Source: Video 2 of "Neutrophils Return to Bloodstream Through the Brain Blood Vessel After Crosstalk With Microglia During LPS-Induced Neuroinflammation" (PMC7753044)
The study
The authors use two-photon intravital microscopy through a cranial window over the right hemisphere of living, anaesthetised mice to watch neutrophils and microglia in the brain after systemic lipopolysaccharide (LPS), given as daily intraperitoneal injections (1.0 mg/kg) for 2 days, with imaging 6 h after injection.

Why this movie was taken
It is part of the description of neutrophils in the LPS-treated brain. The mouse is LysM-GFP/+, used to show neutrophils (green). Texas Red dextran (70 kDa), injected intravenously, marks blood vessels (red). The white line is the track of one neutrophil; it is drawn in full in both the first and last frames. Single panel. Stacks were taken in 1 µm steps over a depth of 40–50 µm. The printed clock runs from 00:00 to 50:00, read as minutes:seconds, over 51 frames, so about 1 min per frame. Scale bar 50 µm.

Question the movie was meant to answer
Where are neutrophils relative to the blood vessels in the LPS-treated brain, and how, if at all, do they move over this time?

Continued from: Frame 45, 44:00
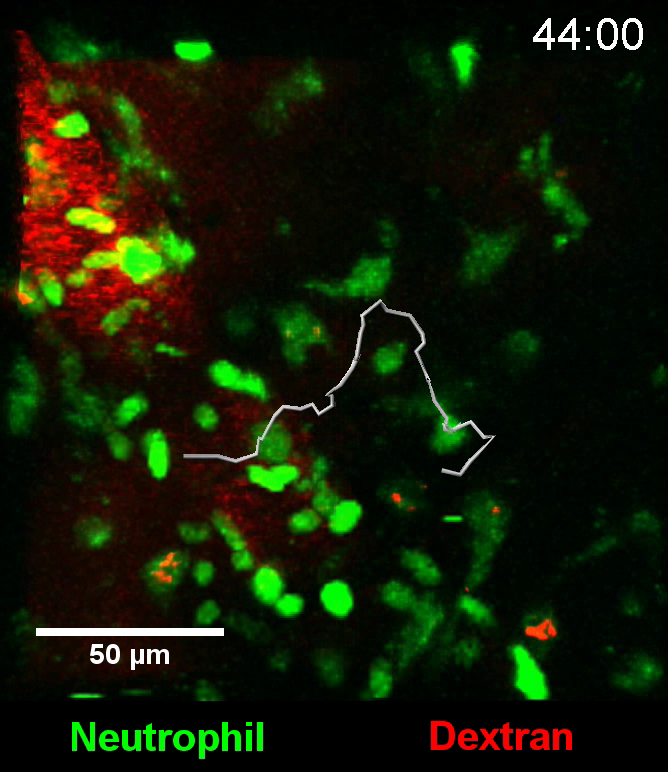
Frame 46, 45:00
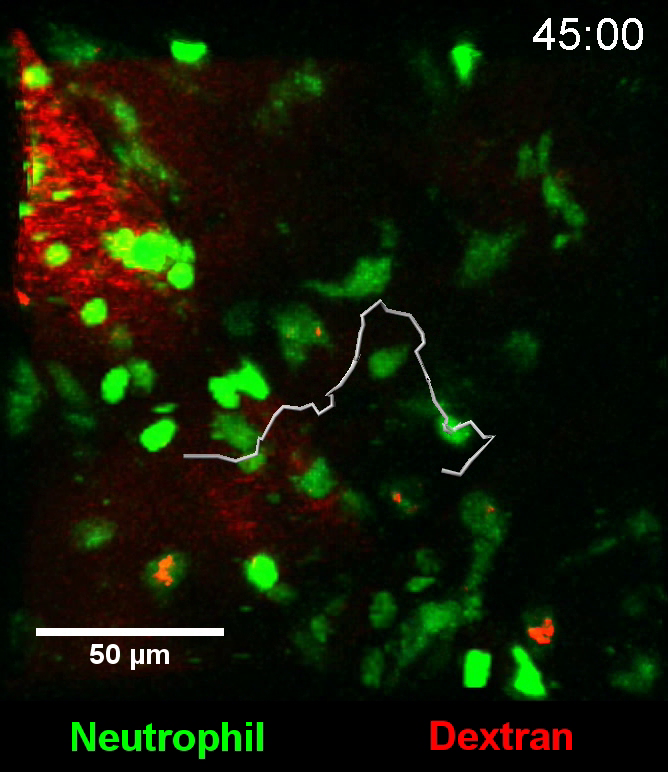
The leukocyte pulse has again cleared within a minute, so most of its cells were only slowed or briefly captured, not firmly arrested. In the dextran-poor part of the vessel, most of the cells delivered by 44:00 are gone. One bright cell carrying a tiny dextran speck stays within about 4 µm after losing its neighbours, and the separate far-end cell does not move although a new bright cell lies beside it. Such selective retention suggests stable adhesion, probably through activated integrins, by only a few cells.

The bright pair at the vessel edge is one of those held. It stops its earlier advance and bends into a two-lobed shape, probably two touching cells spreading on the wall. The arrested core persists too, with a bright round cell now against its lower side; this could be a new capture or a member changing position.

The tracked neutrophil is still at the kink, shifting only 1–2 µm toward the start of its next stretch. That is within the range of its earlier, reversed probes, so it has not yet clearly repolarised.

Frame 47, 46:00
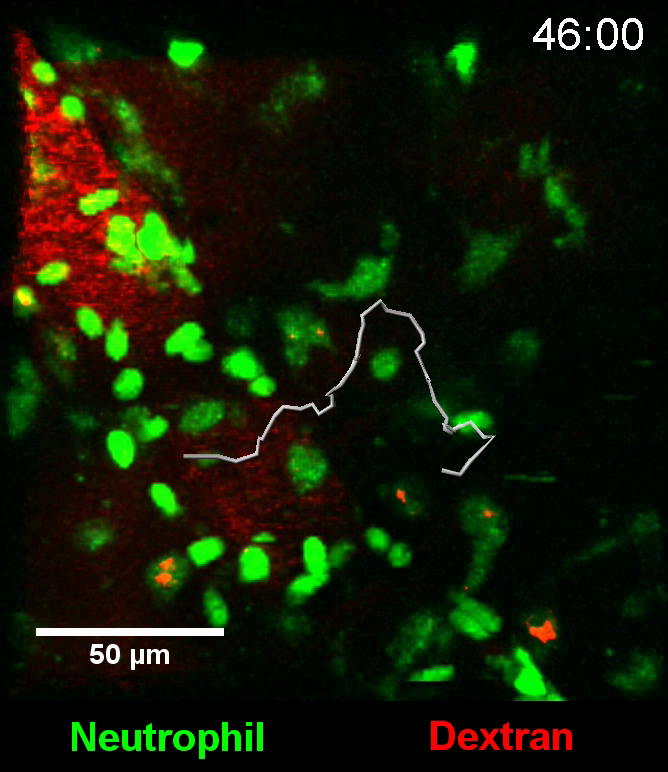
The tracked neutrophil has probably repolarised. It stretches to 10–13 µm and shifts about 5 µm along the next stretch of its route, clearing the kink where it had probed since about 36:00. This is its largest step since then, suggesting one protrusion has finally won, though one frame cannot show that it will last. A fresh dash of GFP near the narrow vessel just beyond its route is probably a cell swept by flow.

Another leukocyte pulse arrives in the wide vessel only two minutes after the last. Over a dozen bright cells appear within the minute, many in files along opposite sides of faint dextran, as expected for cells slowed at both walls of one lumen. The cell with the dextran speck can still be recognised and has crept about 3 µm, so it crawls slowly while newcomers pass. The far-end cell stays where it was.

The arrested core now shows two main bodies. The round cell below it has gone or flattened, so its capture was probably brief.

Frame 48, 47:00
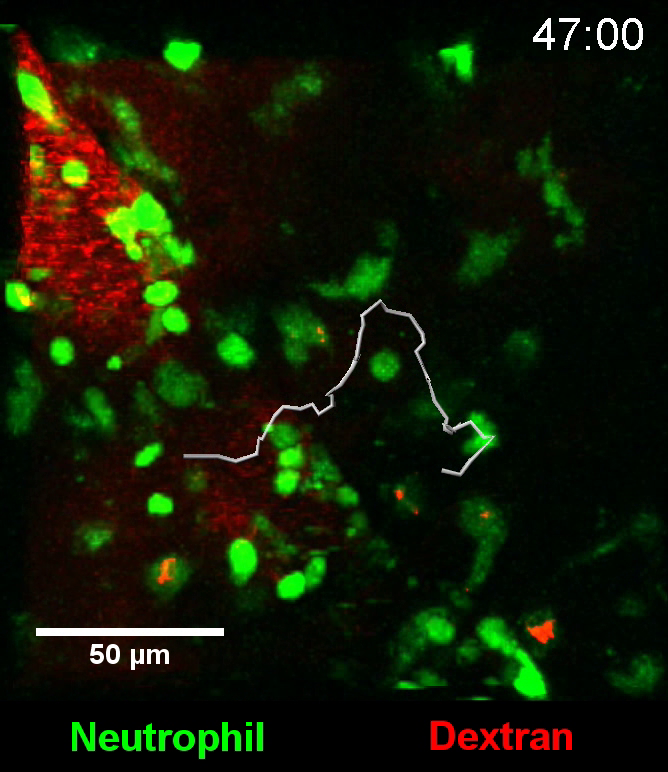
The tracked neutrophil keeps its new polarity for a second step, so the repolarisation at 46:00 now looks real. It advances about another 4–5 µm and reaches the next sharp bend in its route, where its body becomes broader. In projection this bend lies only a few micrometres from the narrow, poorly filled vessel, so the neutrophil may be slowing against that vessel's wall or perivascular sheath rather than in open tissue.

The latest leukocyte pulse is only partly cleared. Most of the cells that lined both edges have gone or been replaced, while a short stack of three cells now sits over the faint dextran where there was only a dim cell, again suggesting delivery by flow and brief slowing. The cell with the dextran speck creeps another 3–4 µm. The far-end cell stays in place, now touched by a dimmer newcomer.

The arrested core's main bodies lie about 6 µm further along the wall, so "arrested" was too strict: members probably creep while adherent, although partial replacement is possible.

In one stationary dim cell, two dextran granules now form a single elongated body, fitting endosome movement or fusion in a macrophage, or simply projected overlap.

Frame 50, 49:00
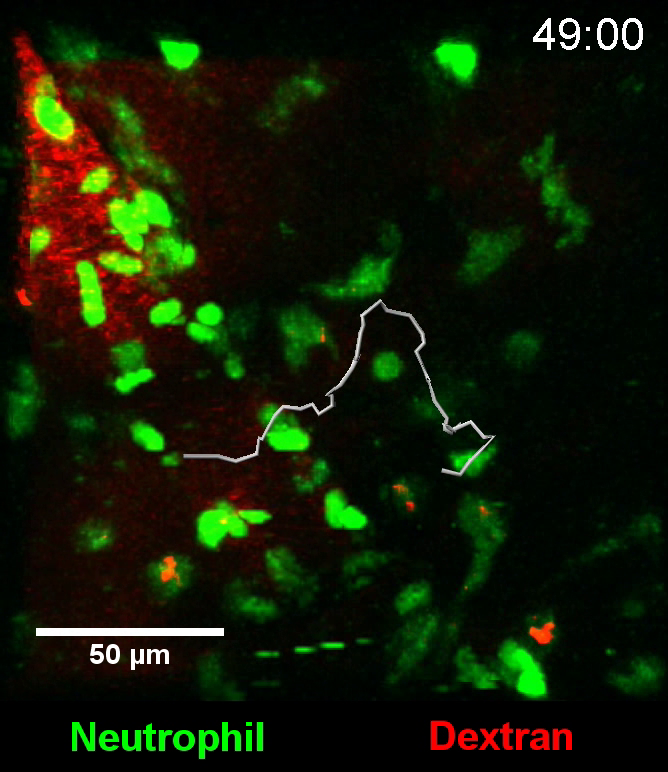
The tracked neutrophil has turned sharply beside the narrow vessel and now crawls along it, roughly parallel to its wall. It slows to about 2 µm at the bend by 48:00, stretching along the new direction, then advances about 6 µm along the last leg by 49:00, with its edge a few micrometres from the vessel's midline. This fits guidance along a vessel wall; in inflamed muscle venules, neutrophils can crawl within the wall for over 20 minutes (PMC6456621). The projection cannot show whether the two lie at the same depth.

Flow keeps delivering cells: many bright cells clear by 48:00 and new ones appear by 49:00. A row of four dashes runs along the same narrow vessel nearer the wide one, probably one fast cell sampled repeatedly during the stack, so this vessel still carries blood although its dextran has almost vanished.

Two cells in the wide vessel crawl steadily toward the arrested core at about 3–4 µm/min, while the core persists. The cell with the dextran speck has moved on about 9 µm and looks lobed or joined by others, so its adhesion allows crawling. The far-end cell stays put beside its dimmer neighbour.

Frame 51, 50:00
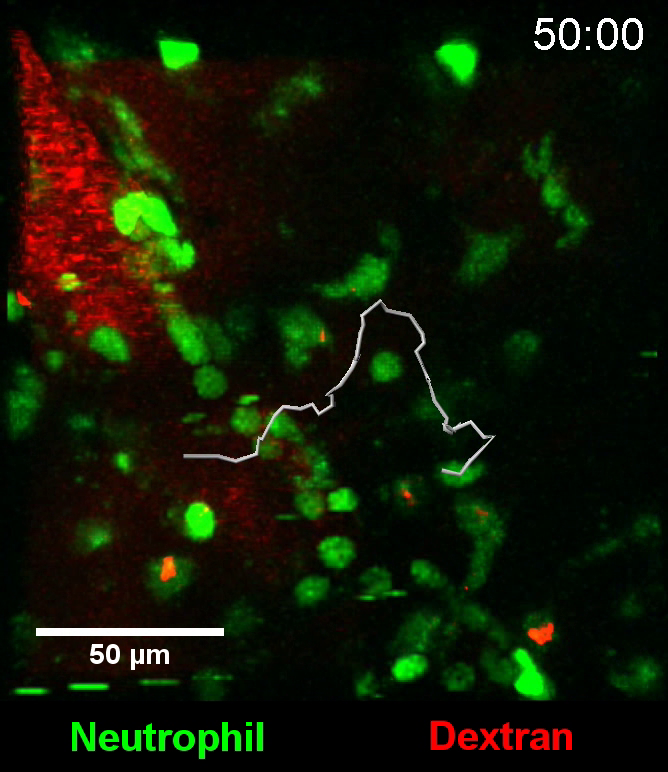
The tracked neutrophil finishes still migrating: it lies across the end of its track after about another 5 µm, still alongside the narrow vessel. Its projected path is about 150 µm for roughly 70 µm of net displacement. It has probably crossed one vessel's wall, turned and paused in the tissue, and ended by following a second vessel, rather than heading straight for one fixed target. Lying on or inside that vessel is not excluded.

Flow meanwhile exchanges most bright cells in the wide vessel. A file of rounder, dimmer LysM-GFP cells now runs from the arrested core along one edge toward the side branch; these are possibly monocytes, or neutrophils lying deeper. Dashes near the file and at the field margin suggest fast carriage continues alongside adhesion.

The core persists, its bright members having crept along the wall. The cell with the dextran speck lies about 7 µm farther on as a compact single cell, so its lobed outline at 49:00 was mostly touching neighbours that have since left. The far-end cell, still in place and single again, remains the steadier of the two.

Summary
After systemic LPS, this vessel, probably a venule, behaves as an inflamed endothelium that catches leukocytes to different degrees, probably through selectins and integrins. Flow delivers LysM-GFP cells in pulses, for example at 07:00, 37:00, 44:00 and 46:00, and most leave within a minute, as brief capture or rolling would predict. A few adhere for longer: a core at the upper wall persists with changing members, one far-end cell shifts less than about 10 µm in 50 minutes, and others crawl at about 3–7 µm/min in opposing directions.

The tracked neutrophil crawls across the wide vessel's area from about 06:00, reaches the wall near 12:00 and lies beyond the dextran by 15:00, so it has probably transmigrated. It then moves by steps and turns: outward by 20:00, around a bend after 27:00 where a dim motile cell meets and briefly trails it, probing at a kink from about 36:00 to 45:00. From 47:00 it turns and crawls beside a second, narrow vessel. Actin-driven protrusion and myosin-driven rear retraction probably power this, but neither is labelled.

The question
The movie answers this partly. Neutrophils are associated with vessels and also lie in dextran-poor areas from 00:00. Those at the vessel pass, adhere briefly, remain at the wall or crawl. The tracked cell moves from the vessel's area (07:00–12:00), past its edge (13:00–15:00), through apparent parenchyma (20:00–46:00) and then along the edge of a vessel about 9 µm wide (47:00–50:00), about 150 µm for 70 µm net. This clearly shows slow, turning migration.

Crossing itself is probable, not proven. The projection hides depth, and dextran is an increasingly poor guide: its signal falls to about a third between 05:00 and 50:00 in the unsaturated part of the wide vessel and to about a tenth in the narrow one, where dashes of flowing cells continue. One track cannot give a frequency. This movie has no untreated brain; in the paper's companion movie, PBS and LPS fields of similar size show under 10 and about 60–85 GFP cells, which links the accumulation, though not this cell's path, to LPS.

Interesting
Dim, stationary GFP cells gain dextran granules, absent or barely visible at 00:00, clear in two cells by 20:00 and in several by 45:00–50:00, while dextran declines in the vessels. Perivascular or meningeal macrophages may be taking up tracer; venules leak albumin in another LPS model (PMC6823551). Accumulation is clear and identity moderately likely. Leakage is less certain, since tissue haze rises only slightly here and also rises in the PBS field. CD206 labelling and dextrans of several sizes, with and without LPS, would test this.

The tracked neutrophil's last leg runs almost parallel to the narrow vessel. Vessel walls may guide tissue neutrophils, but chance is possible with one cell. 3D tracking with a basement-membrane marker would decide.

Leukocytes arrive in pulses and leave quickly. Clusters elsewhere may release, or flow may fluctuate; sampling once per minute could also exaggerate pulsing. I am confident of the turnover, unsure of the cause. Fast line scans of blood flow, with selectin or integrin blockade, would separate these.

Two bright GFP cells in dextran-poor territory near the upper margin seem to stay throughout, displaced only about 10–15 µm overall. They may be retained neutrophils or resident myeloid cells; confidence is moderate because identity between frames is inferred. Ly6G labelling would help.

